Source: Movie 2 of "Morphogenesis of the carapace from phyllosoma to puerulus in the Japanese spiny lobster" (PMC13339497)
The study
The authors ask how the flat, planktonic phyllosoma larva of Panulirus japonicus becomes the three-dimensional, swimming puerulus in a single molt. They concentrate on the carapace, using micro-CT and electron microscopy of fixed animals, live video, and computer and paper models.

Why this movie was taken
It is the overview recording of one live, cultured, untreated animal, meant to cover the whole metamorphosis from a final instar phyllosoma to a puerulus. It was filmed with an ordinary video camera (the paper lists a Sony FDR-AX and an iPhone SE2, without saying which was used here). There is one panel, a pale, transparent animal on a dark background, with no stain or fluorescent marker; brightness is reflected or scattered light. No clock or scale bar is visible in the two frames seen, and frame interval and playback speed are not stated. The file has many repeated frames (about 467 distinct of 5617). The view of the animal differs between the first and last frames.

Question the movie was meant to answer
How do the shape and posture of the body, and especially the carapace, change during metamorphosis, and what movements does the animal make?

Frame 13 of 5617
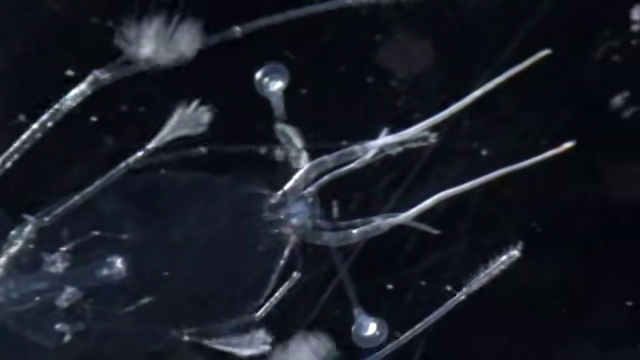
The animal is a final-instar phyllosoma, a spiny lobster larva built as a transparent, leaf-thin drifter. Its head ends in two globular eyes on long stalks, with the antennules and long antennae between them. Behind these, the cephalic shield spreads as a sheet so clear that only its faint edge shows, and the compact structures near its rear are probably the mouthparts around the mouth. Slender legs surround the body; the feathery tufts are setae, probably on swimming exopods, whose beating normally propels the larva.

Because cuticle cannot be remodelled freely once hardened, a crustacean changes form by having its epidermis secrete a new, folded cuticle beneath the old one, then expanding it at ecdysis. The movie asks how one such molt turns this flat shield into the puerulus's three-dimensional carapace, and which movements accompany it.

For now the larval form is intact: eyestalks extended, shield still broad and no visible split. No branched midgut gland is evident in the shield; in P. japonicus its retraction precedes metamorphosis, but low contrast could also hide it. The dense distal antennae and the crumpled material in one eyestalk may be new tissue or cuticle inside the old, though one frame cannot establish that.

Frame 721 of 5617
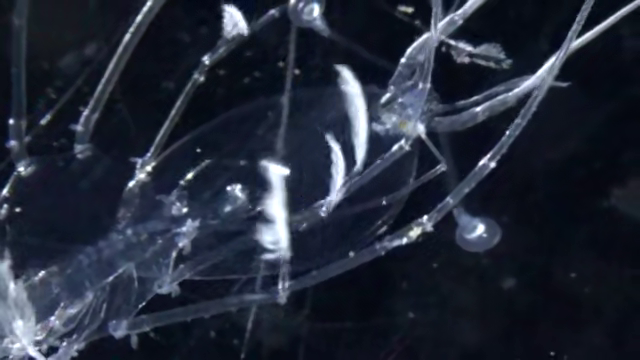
The larva is still swimming as a phyllosoma, and its metamorphic molt has not visibly begun. The setal brushes on the exopods change between spread fans and compact, curved combs. This fits a beat in which the setae open to push water and fold on recovery, although the frames are too sparse to follow a stroke.

The shield keeps its broad, smooth oval outline. The steeper posture now probably reflects the animal tilting rather than its body folding. Behind the thorax, the abdomen already carries paired pleopods and a tail fan; in the puerulus, the pleopods take over propulsion.

The inner ring in the clear eye is probably deep retinal tissue seen through transparent optics, though a new eye surface withdrawing from old cuticle would look similar. Both eyestalks now appear smooth and slender, so the crumpled material I noted in one was probably an overlapping limb.

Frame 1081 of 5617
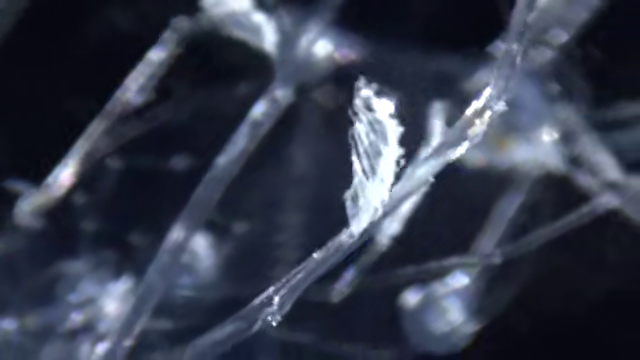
The larva remains a phyllosoma, still working its exopods, with no visible opening of the old cuticle. The setae appear as narrow combs and then, on one exopod, as a broader plume of separate strands. That fits continued beating, although part of the difference comes from changing view and focus.

The shield keeps its smooth, rounded front, so I see no folding of the future carapace yet. A close view of its margin does show a double contour. This could be epidermis or new cuticle drawing back from the old cuticle (apolysis), but the upper and lower faces of a thin, transparent rim would look the same.

The clear eye again has a dense core inside a pale shell. Seeing this from another angle supports real layering, but not which layers they are. Slender limb tips come into view, probably walking legs, one with its end segment bent back toward a spiny shaft; in phyllosomas generally, such tips help hold prey.

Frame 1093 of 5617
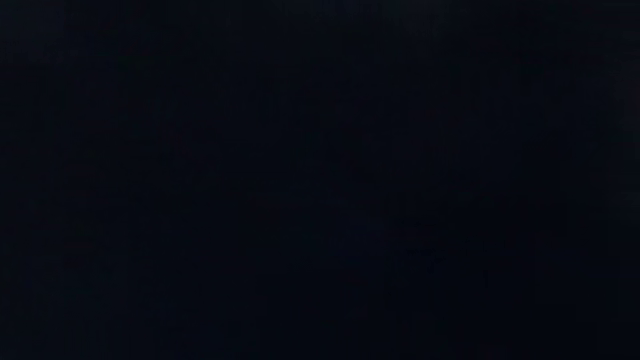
The animal's condition cannot be followed here. The picture goes dark within a few frames, but it does not become fully black as it is at the very start of the file. The larva has therefore probably just left the view, by its own movement or the camera's, and the darkness says nothing about its state. Its last visible state was still that of a phyllosoma, with slender, straight limb segments, a comb of setae standing off one limb and a clear, globular eye, and none of the visible parts showed old cuticle splitting or slipping off.

The break still matters for timing, because a cut cannot be excluded. In crustaceans generally, the epidermis lays down the new cuticle well before ecdysis, while the shedding itself is comparatively brief; hidden preparation could therefore have advanced across a gap, but nothing here shows that it did.

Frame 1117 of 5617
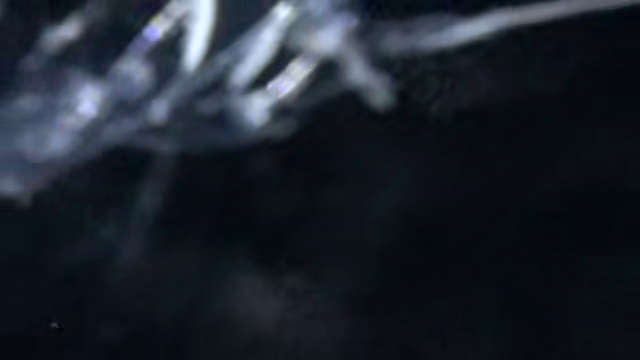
The larva is moving in and out of a tight close-up, so its body is seen only in pieces. A translucent band, either a limb or the edge of the shield, crosses the view and is gone, the water is empty again, and then a crowd of limbs enters. This fits the animal leaving and re-entering the view, by its own swimming or a camera movement, so a long missing stretch of its life is unlikely, though not excluded.

The limbs now in view converge on a pale strip of body, probably the underside of the thorax with its leg bases, and one long, slender appendage reaches away. Several segments look dense and white beside their glassy neighbours. Muscle or new tissue inside clear cuticle could cause this, but so could glancing light and blur. Nothing shows the old cuticle opening, and the shield cannot be judged from this view.

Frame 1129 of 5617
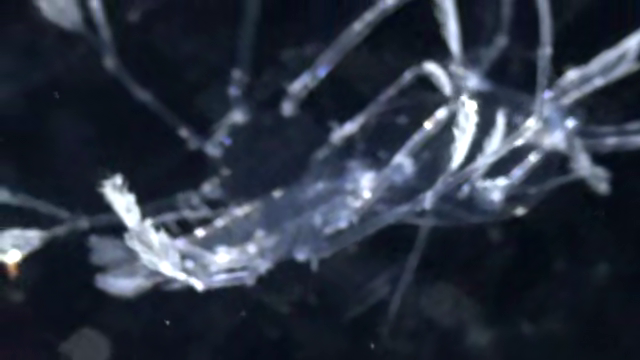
The larva comes back into view nearly whole and is still a phyllosoma: long, jointed legs radiate from a glassy body, and nothing shows the old cuticle splitting or a puerulus emerging. Its exopod setae are mostly gathered into dense, compact brushes, two of them lying beside the tail end with frayed tips. This fits the folded, low-drag recovery phase of swimming, but limbs held at rest would look the same.

Sharper focus corrects my last note: at least two of the dense white "segments" were folded setal brushes, so they are no evidence of new tissue inside old cuticle. The pale strip I took for the thorax may instead be the shield seen obliquely, since a clear sheet with a smooth curved margin now spans the limbs there.

The body looks narrow and bowed, probably because a flat animal has tilted nearly edge-on. Pale lobes behind it are probably the tail fan.

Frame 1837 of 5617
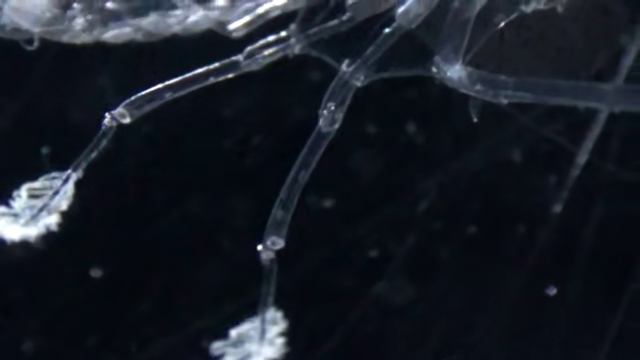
The larva still has its phyllosoma shell, but the first inner changes of metamorphosis now probably show. Earlier the eyes stood out sideways on thin stalks, about three to four eye-widths from the head. In this stretch both lie swung back over the shield, and the distance falls to roughly one and a half to two and a half eye-widths, with the nearer stalk looking short and broad. Tissue inside the stalks may be contracting and drawing the eyes in, although foreshortening could contribute. The eye keeps its dense core in a pale shell.

The tail end changes too. It first carries spread, thin tail-fan plates, but later ends in a compact bright knob behind a thick abdomen that still bears its pleopods, as if new tissue were gathering inside the old tail. The shield itself is still broad and clear with a smooth margin in the views that include it, and I see no splitting.

Close up, each exopod is a glassy tube with a compact joint and a slender end piece carrying dense setae. Those end pieces change angle little, so no swimming stroke is resolved. The thicker limb beyond them is probably a leg's endopod, the branch kept for walking. Some shafts look nearly empty, and one shows a nested outline near its base; tissue withdrawing from old cuticle would look like this, but so would thin, transparent muscle.

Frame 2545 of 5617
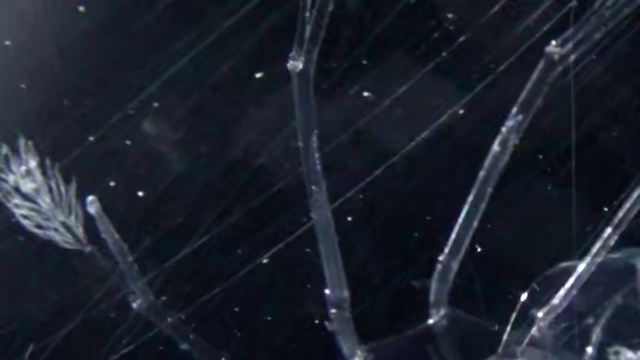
The animal is now remodelling inside its larval cuticle and is no longer visibly swimming. Seen nearly whole early in this stretch, its trunk and abdomen are dense, no broad shield stands out, and the tail ends in a compact knob within a thin clear outline, probably new tail tissue drawn up inside the old tail fan. Late in the stretch the head comes into view. A bright eye core sits against it beside a clear capsule that looks empty, so the eye has probably withdrawn from its larval cover. Just behind, a transparent sheet curves in a wavy fold where the larva had a smooth, flat shield. This is probably the shield's epidermis, the future carapace, drawing in from the old cuticle; a companion movie of this study is devoted to such a contraction early in metamorphosis.

The setae, seen close up as feathery, partly open plumes, stay spread without a stroke. The legs swing slowly together by roughly 15 to 20 degrees, which fits the whole animal turning more than individual joints bending.

Each leg forks at a bright joint into a setose exopod and an endopod. One endopod is short with a smooth, rounded tip, probably a healed break, since crustaceans seal lost limbs and regrow them over later molts.

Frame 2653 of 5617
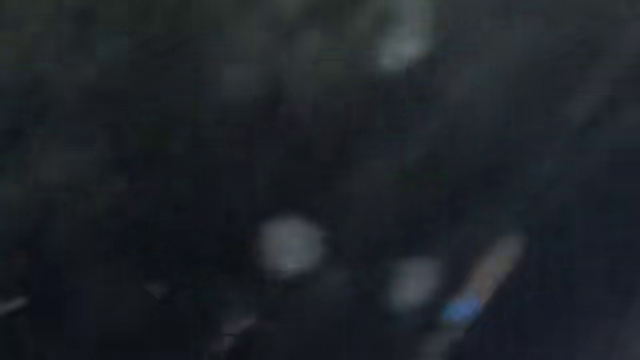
The animal is in its metamorphic molt, with a compact new body forming among thin, glassy larval limbs. Its head carries a glossy, rounded eye pressed close to the front, with a clear oval capsule beside it, probably the old eye cuticle. Behind the head, at a narrow waist, a transparent rounded lobe bulges to each side. These lobes are probably the two halves of the future carapace, drawn back from the old shield's front edge into curved folds, though their thinness makes the layers hard to separate.

The thorax and abdomen form a broad, dense trunk. Its faint cross-bands probably mark body segments, and slender rods lying along it are probably new legs still inside or leaving the bases of the old ones. The trunk tapers to a bright, compact tail knob, so the new abdomen has probably not yet left its larval cover. I cannot find a split in the old cuticle.

The old legs keep their bends as the view shifts, as emptied or resting limbs would. The final frame is too defocused to show the animal's state.

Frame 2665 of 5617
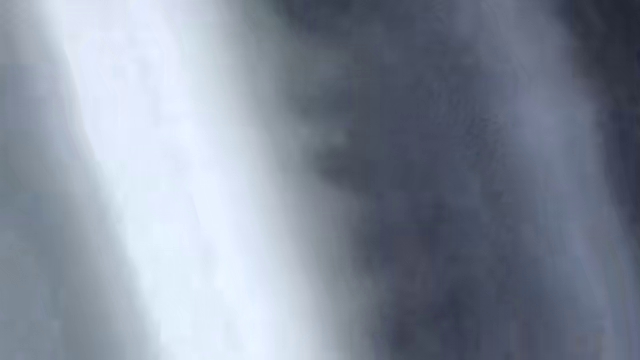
The animal's state cannot be read over this interval, and the abrupt brightening is not a step in the molt. A broad, blurred, pale band replaces the dark scene within a few frames, which is too sudden for tissue whitening or cuticle being shed. I can find no joint, seta, eye or segment in it, so it is probably the vessel wall or a lit surface caught as the camera moved, although a limb pressed out of focus against the lens cannot be fully excluded.

The stage must therefore still be taken from the last clear view, in which a compact body with its eyes at the head lay among glassy larval limbs. If there is a cut here, an unknown stretch of the animal's life may be missing, so any change in the next clear view could not be timed from frame numbers.

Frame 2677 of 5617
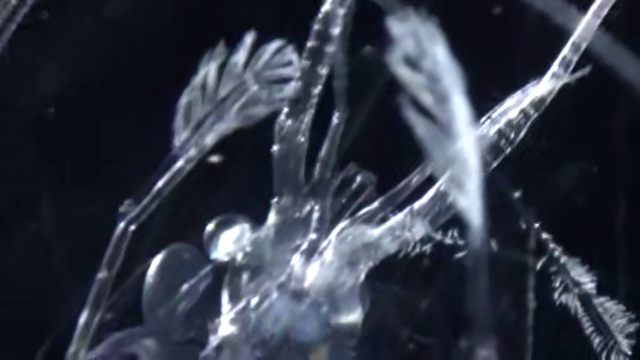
The molt continues with the same arrangement as before the bright interruption, now seen more sharply at the head. Two rounded, glossy bodies, the new eyes, sit close against the dense head, whereas the larva's eyes stood far out on long stalks. Beside one lies a clear oval capsule with a thin strand inside, probably the old eye cuticle left empty as tissue withdrew; the strand could be tissue or a fold of cuticle. Thick appendages with rows of bright points leave the head, probably the antennae. One narrows abruptly beside a frayed, pointed end, which could be a loose old sleeve or an overlapping limb tip.

This supports a puerulus lying within or partly out of its larval cuticle. A curved clear edge behind the head belongs to the sheet I took for the future carapace. The exopods keep their setae in clumped fans, but no stroke can be followed. Because head, capsule and limbs keep their arrangement, this is a closer view of the same state, not a new step.

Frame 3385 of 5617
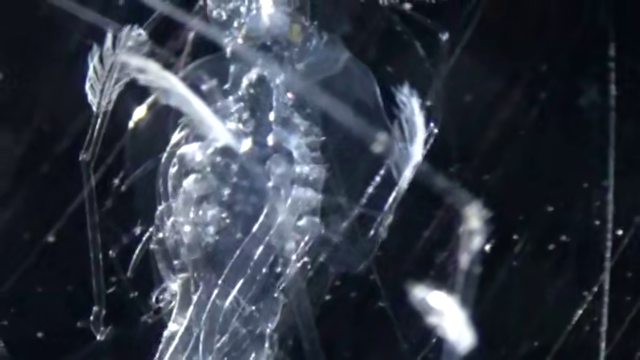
The animal is drawing its new carapace and legs together inside the old cuticle. On each side a transparent sheet, probably the future carapace, leaves the neck in a wavy front edge and spreads as a rounded lobe beside the trunk, well behind the head. In several views a fainter arc lies outside one lobe. That arc is probably the old shield's rim, and the space between them fits epidermis that has pulled away from the cuticle above it. The lobe looks narrower in the last views, but the animal also turns, so I cannot measure how far it contracted or call it folding downward.

The new legs are probably being drawn out of the larval ones. Behind the head, slender rods first leave the thorax at an angle and curve back, then trail in a tight bundle along the body. Meanwhile several setose exopods stay splayed with little change in their bends, as nearly empty cuticle would. Soft, unhardened new cuticle would let legs slide out through narrow joints.

The antennae show close-set cross-bands, probably the ring-like articles of new flagella inside clear old sleeves. The thorax shows repeated ridges, probably leg bases, on either side of a clearer midline. The split remains hidden.

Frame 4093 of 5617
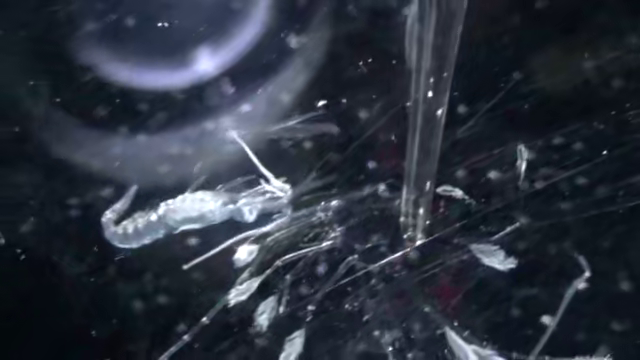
The puerulus pulls its abdomen out of the larval tail and then thrashes, which settles that the dense trunk was a new body. The smooth, rounded tail end first slides forward, leaving behind the old abdomen as a crumpled, clear shell with empty appendages. Soon the bare abdomen lies beside that shell with its tail fan exposed, while the new legs spread from the thorax. The abdomen then flexes so fast that the body blurs, and later takes hooked, arched and nearly straight postures. Such flexing probably helps pull the soft body free.

This emergence and the first strong flexing occur before any tool is in view, so they are probably the animal's own effort. A bubble-filled tube, probably a pipette, then enters beside the shed limbs, and from that point handling may move or help the animal.

The head end, with rod-like antennae, stays joined to the tangle of glassy limbs bearing clumped setae. These are probably shed exopods, so the front appendages may be the last to come free. Small clear ovals near the head in some views are probably the empty eye capsules. The thorax looks narrow and rounded, but the carapace edge and its folding remain unresolved.

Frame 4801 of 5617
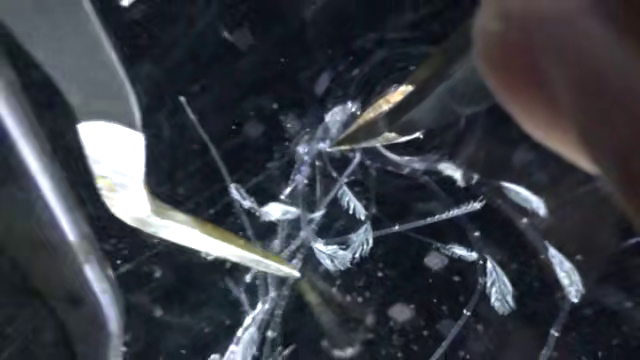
The puerulus is not finishing its molt alone: its front end stays caught in the larval cuticle, and a person is now pulling the two apart with forceps. The pale body first lies and hangs with the old limbs still attached. One pair of forceps then grips the glassy cuticle while a second pair works beside a dense mass, probably the puerulus, with strands drawn out between them. These are probably old leg sleeves or new appendages still inside them, which supports my guess that the front appendages come free last. Long limbs must slide out through narrow joints, so a soft animal can easily snag there.

The held material keeps its jointed tubes and setal fans, as shed cuticle would; the swimming setae are apparently being left behind with it. The dense body is no longer clearly in view, and a pale piece at the edge could be either animal or cuticle, so complete release is unproven. Movements and timing here cannot be read as natural ecdysis, and the carapace cannot be judged.

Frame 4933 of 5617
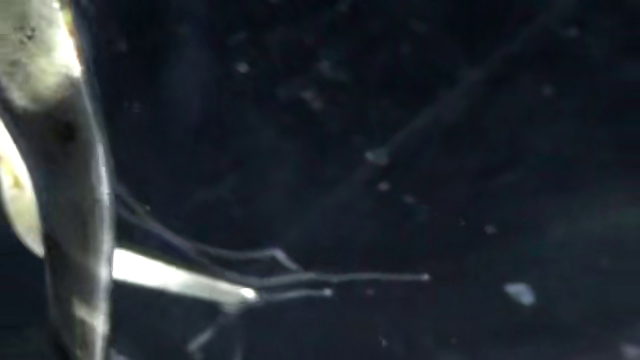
The puerulus's slender front appendages now seem to be out of the larval cuticle, though forceps are still handling the animal. First, a dense, curled body lies against the tangle of setose limbs, so the pale piece I could not assign was probably the animal, still attached at that point. The tangle is then seen held by one pair of forceps. After that, smooth threads with small bright tips trail from beside the other pair, without the setal fans of larval exopods.

The longest are probably the puerulus's antennal flagella, perhaps with leg tips beside them, because they are very long, thin and evenly tapering. One thread first loops in a smooth S, as a flexible flagellum or a limb in soft, unhardened cuticle would, whereas later one shows a sharp bend, which could be a joint or a flagellum kinked by contact. Water drag or handling could cause the bending, so I cannot call it muscular movement.

A pale, glassy mass, probably the body, lies largely hidden behind the forceps. Full release and the carapace's shape remain unresolved.

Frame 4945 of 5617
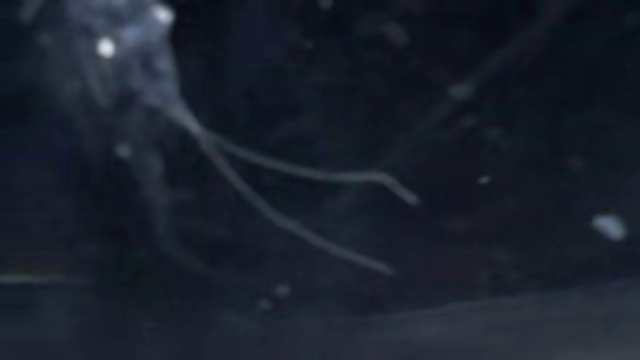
The puerulus, or at least the piece carrying its slender appendages, is no longer gripped where I can see it. The forceps have gone, while the same debris stays in place around it, so this is the same scene rather than a new stage. Two long, smooth, tapering appendages leave a pale, glassy mass from nearly the same point, and I see no setal fans on them. A matched pair this long and slender is probably the two antennal flagella, now free of their larval sleeves to the tips; any fine banding would be lost in this soft focus.

One keeps its sharp bend near the tip, which could be a kink in a flexible flagellum left by contact or handling. Its neighbor now hangs more steeply, splayed away from it. Release from the forceps or water drag would probably do this, so it is not evidence of muscular movement.

The two bright points on the pale mass could be eyes, joints or glints. Neither the carapace nor complete freedom from the old cuticle can be judged.

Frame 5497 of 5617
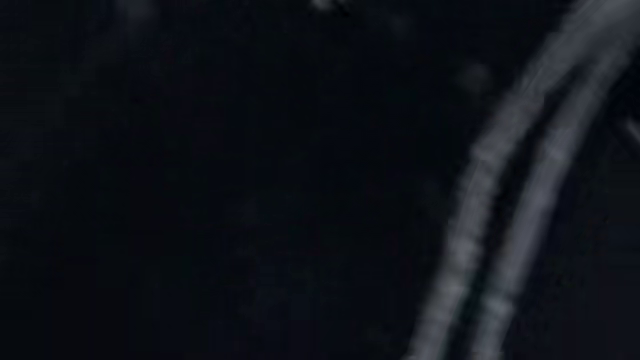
The puerulus is now free of its larval cuticle. The two long threads come into focus as antennal flagella, cross-banded down to short, plain tips, as chains of ring-like articles would be; they bend in smooth curves and carry no old sleeve. The larval cuticle then appears by itself, a tangle of glassy limbs and setal fans with no dense body, and the puerulus lies whole elsewhere. Forceps helped, so neither effort nor timing can be inferred.

Its body is compact and elongated, with a deep, rounded trunk in place of the broad shield. In side view a smooth, clear wall, probably the carapace, covers the thorax from the back down its flank, and a row of narrow upright plates shows through it, perhaps gills or leg bases. The studded lower face is probably folded leg bases. The three-dimensional carapace is therefore seen in its finished place, although its folding down was never visible.

The abdomen changes posture, hooked in some views and nearly straight in one, with a comb of projections, probably pleopods, along its underside. These are the puerulus's swimming limbs, but no beat can be followed. The eyes sit close to the head, one with a dark centre, and the antennae run forward together.

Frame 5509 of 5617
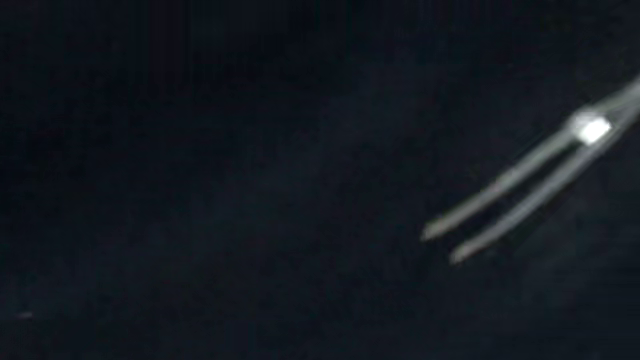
The puerulus probably still carries its two long antennae forward as a pair, although only these appendages remain in view. The two slender rods run nearly parallel and come together toward the animal, keeping the arrangement of the banded flagella seen just before. Their free ends now show: both are short, blunt and slightly darker, with no larval sleeve trailing from them. If these are the flagella, they have come out of the old cuticle down to their tips, which supports complete release. The bands are no longer resolved, probably because the view is wider. Without them, paired forceps tines, used on this animal earlier, remain a possible alternative.

The gentle bend near one tip could reflect flexible ring-like articles or water drag, and I cannot follow any active sweep. The intense spot where the rods converge is probably a glint, so it is not evidence of an eye or new tissue. The carapace is out of view.

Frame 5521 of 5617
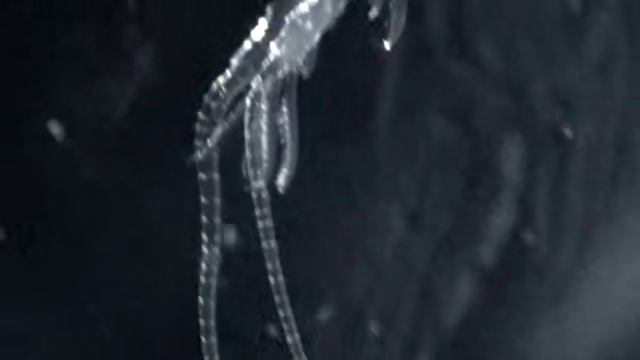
The puerulus now shows its new front appendages in close-up, and they belong to a settling lobster rather than a drifter. Two long, glassy flagella carry paired bright points at regular intervals along both edges, probably the rims of ring-like articles or small setae on them. Such a chain bends without one large joint, as one flagellum does in a smooth curve near its base. Pueruli of spiny lobsters have arrays of pinnate sensory setae along the antennae that may detect sound in water [PMC4910976]. Clear walls are normal in this transparent stage, so they do not mean empty cuticle.

Shorter appendages leave the pale head beside the flagella. One tapers across an antenna and another ends bluntly; these are probably antennules or folded legs.

The flagella run out of view, so their tips are not shown here. The view changed abruptly; neither active movement nor the carapace can be judged.

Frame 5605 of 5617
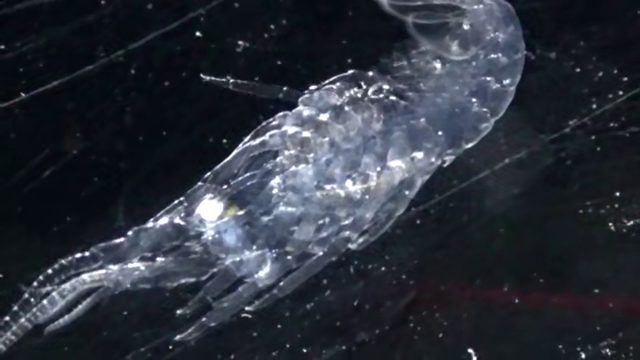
The puerulus lies mostly still with its body packed into a compact, swimming-lobster form. The studded face I tentatively assigned to leg bases now resolves into rows of stout, jointed segments, so this is the underside of the thorax. The legs are folded forward against it, with several tips beside the head, while one stands out from the flank and keeps its angle. Clear margins run along the thorax and are probably the edges of the carapace wrapped down around it, though overlapping legs make its outline uncertain.

The abdomen is hooked under, with overlapping tail-fan plates inside the bend. The comb there shows as long, separate blades, then as a blurred fringe beside sharply focused segments. These are probably pleopods, and the local blur may mean they are beating, but depth of focus could also explain it.

The banded flagella run forward with a shorter, blunt appendage, probably an antennule. No larval cuticle remains attached where I can see, which further supports release. The shifts in framing are the camera's, so no further shape change can be claimed.

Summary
A crustacean grows its next body form as a soft, folded cuticle beneath the old one, then sheds the old and expands. In this way a flat, drifting phyllosoma becomes a puerulus in one molt. Times are frame numbers, because the real interval is unknown and the clips may be discontinuous.

From frame 13 to about 1131 the animal was a larva with a broad, transparent shield, long-stalked eyes and setose exopods, probably beating. By 1171–1571 the eyes lay nearer the head and the tail fan had become a compact knob, while the shield still looked broad. At 2451–2641 the eyes sat against the head beside a clear capsule, and the shield's thin tissue formed curved, wavy-edged lobes behind the head. Up to 3441 the lobes lay inside a fainter outer arc, and slender legs came to lie backward in a bundle. At 3471–3551 the new abdomen slid out of the larval tail, leaving an empty shell, and by 3571–3621 it flexed violently, before any tool was in view. A pipette was present from about 3761 and forceps from about 4561, while the front stayed in the larval cuticle. At 4951–5141 the banded antennal flagella were free to their tips; at 5281 the shed cuticle lay alone. At 5291–5605 the puerulus lay free, with legs folded beneath the thorax.

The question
The movie answers partly. It shows the change in overall form and posture clearly: the broad shield and splayed limbs (13, 401) give way to a narrow, deep body with folded legs and forward antennae (5301, 5605). For the carapace it shows three states: a flat shield (to about 1551), clear lobes drawn in from the old shield (2451–3441), and a smooth wall over the flank of the thorax (5491). It does not show the wall folding down or expanding, and tilt prevents measuring how far the lobes contracted. The movements seen are changes in the setal fans, probably swimming (13–1081), realignment of the legs (3385), withdrawal of the abdomen (3471–3551) and strong abdominal flexing (3571–3751). Camera motion, changing views and handling from about 3761 limit what can be called the animal's own effort later, and nothing can be timed.

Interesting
1. The eyes retreat toward the head early, from three to four eye-widths away (21–721) to about one and a half to two and a half (1351–1551) and then against it (2451), leaving a clear capsule. This begins while the shield still looks flat. Confidence is moderate to high for the retreat and lower for its early start, because foreshortening could mimic it. Staged micro-CT of eyestalks, with labelled retina and optic nerve, would test this.

2. The abdomen comes free first and the front appendages last, and the front seems to snag (3471–4933). The study's companion movie of late metamorphosis shows the same order, though it may be the same animal. Long limbs leaving narrow joints could make this a vulnerable step, but handling or culture conditions could also cause the snag. Confidence is moderate for the order and low for the vulnerability. Filming many untouched molts and scoring order and failures would test it.

3. Setal fans stay with the discarded limbs (3551–5281), and exopod shafts looked nearly empty before emergence (1837–2545). Exopod muscle might regress before ecdysis, costing swimming power. Confidence is low, because thin muscle is transparent. Muscle staining and cell-death assays on staged exopods, with beat recordings, would test it.

